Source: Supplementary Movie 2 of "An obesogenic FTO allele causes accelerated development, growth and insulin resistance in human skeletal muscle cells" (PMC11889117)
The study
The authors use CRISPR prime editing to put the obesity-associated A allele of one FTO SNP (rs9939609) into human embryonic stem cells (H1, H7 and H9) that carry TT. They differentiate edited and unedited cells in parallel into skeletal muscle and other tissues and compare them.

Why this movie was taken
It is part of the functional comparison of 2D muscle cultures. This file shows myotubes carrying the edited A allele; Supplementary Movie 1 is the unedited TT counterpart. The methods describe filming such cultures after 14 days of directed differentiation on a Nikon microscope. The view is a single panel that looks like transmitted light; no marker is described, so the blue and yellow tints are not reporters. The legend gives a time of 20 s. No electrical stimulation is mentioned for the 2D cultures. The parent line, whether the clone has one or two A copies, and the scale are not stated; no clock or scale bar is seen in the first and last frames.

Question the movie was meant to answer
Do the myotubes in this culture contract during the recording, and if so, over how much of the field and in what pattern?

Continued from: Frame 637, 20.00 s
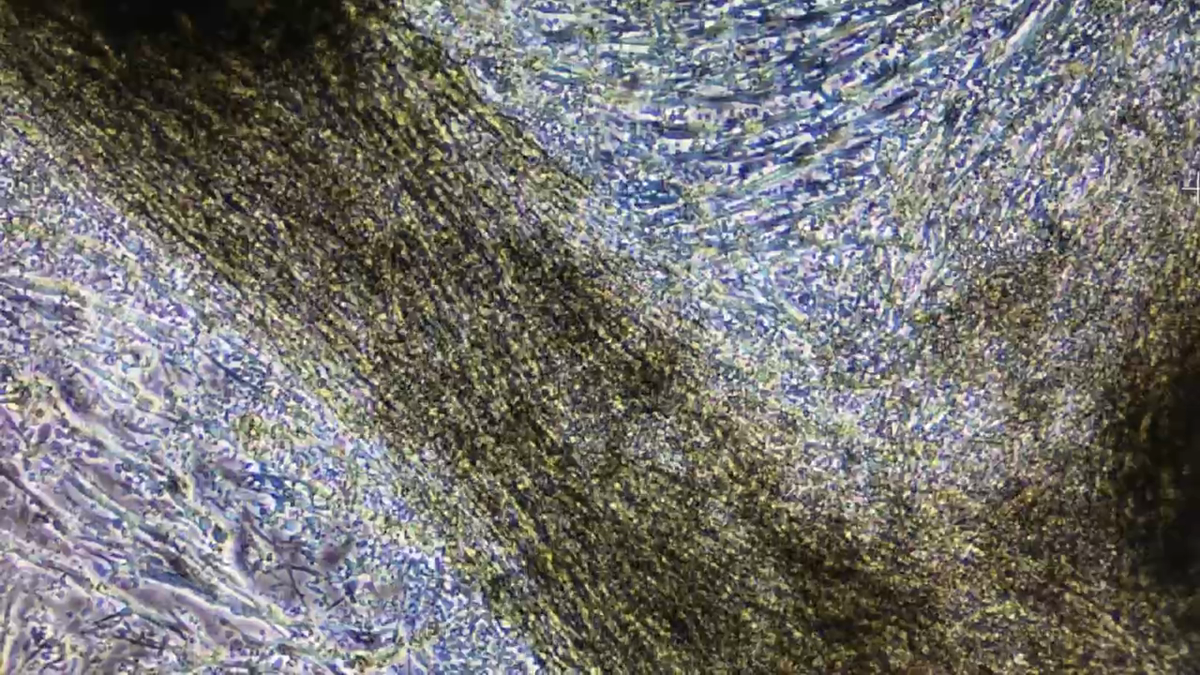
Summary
This two-week culture has organised into a thick, aligned bundle of elongated cells, probably myotubes, with a curved sheet along one side and flatter, spread cells along the other. It contracts spontaneously, as stem-cell-derived myotubes are known to do by two weeks (PMC5760720). Three times, starting near 0.25, 8.1 and 18.75 s, the bundle slides along its axis toward the dark mass at one end. It moves by about 5% of its width within roughly 0.25 s, returns, swings less than half as far the other way, and settles about 1.5 s after it began; the last twitch is still finishing at 20 s. Between these events, near 4.2, 10.25 and 14.9 s, a curved strip from the bundle margin to a thicker patch makes a smaller pull away from the bundle and returns. Otherwise the tissue rests. In mature myotubes, depolarisation acts through Cav1.1 and RyR1 to release calcium, myosin pulls on actin, and SERCA clears the calcium; the movie shows only the resulting motion.

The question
Yes, the myotubes contract. Bundle contractions move about half the field, including dragged neighbours; strip contractions move roughly a tenth. Within the bundle, firing is nearly synchronous: the end near the dark mass leads by under 0.1 s. Bundle contractions begin about 7.9 and 10.6 s apart and strip contractions about 6.0 and 4.6 s apart, so both are infrequent and uneven, and neither keeps a fixed delay from the other. The spread flank cells never visibly shorten. Force cannot be judged, because scale and stiffness are unknown.

In the single TT field of Supplementary Movie 1, the view is moved twice; otherwise most cells hold still, and one small site twitches about every 1.0 to 1.5 s. The two fields differ in layout, so one of each cannot show an effect of the A allele.

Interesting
First, the culture behaves as at least two independently triggered groups joined mechanically. The bundle stayed quiet while its margin was tugged. I am confident of the separate timing but not its cause: electrical coupling may be strong within groups and weak between them, or stray neurons, which such cultures can contain (PMC4672046), may drive each group. Calcium imaging, gap-junction block, and tubocurarine to block nerve input would separate these; dantrolene or a myosin inhibitor should stop the motion.

Second, each bundle twitch overshoots on the return, most at the far end. Damped tissue should not spring past rest, so fibres toward the far end probably contract later or relax later. Confidence is moderate. Fast calcium imaging along the whole bundle, including beyond this view, would test it.

Third, the bundle runs from one very dark mass, another lies across the field, and the spread cells look different. The masses may be multilayered muscle that anchors or generates the pull, and the spread cells may be unfused progenitors or non-muscle cells. Confidence is low to moderate. Confocal depth imaging with myosin heavy chain, PAX7 and fibroblast markers would show which.

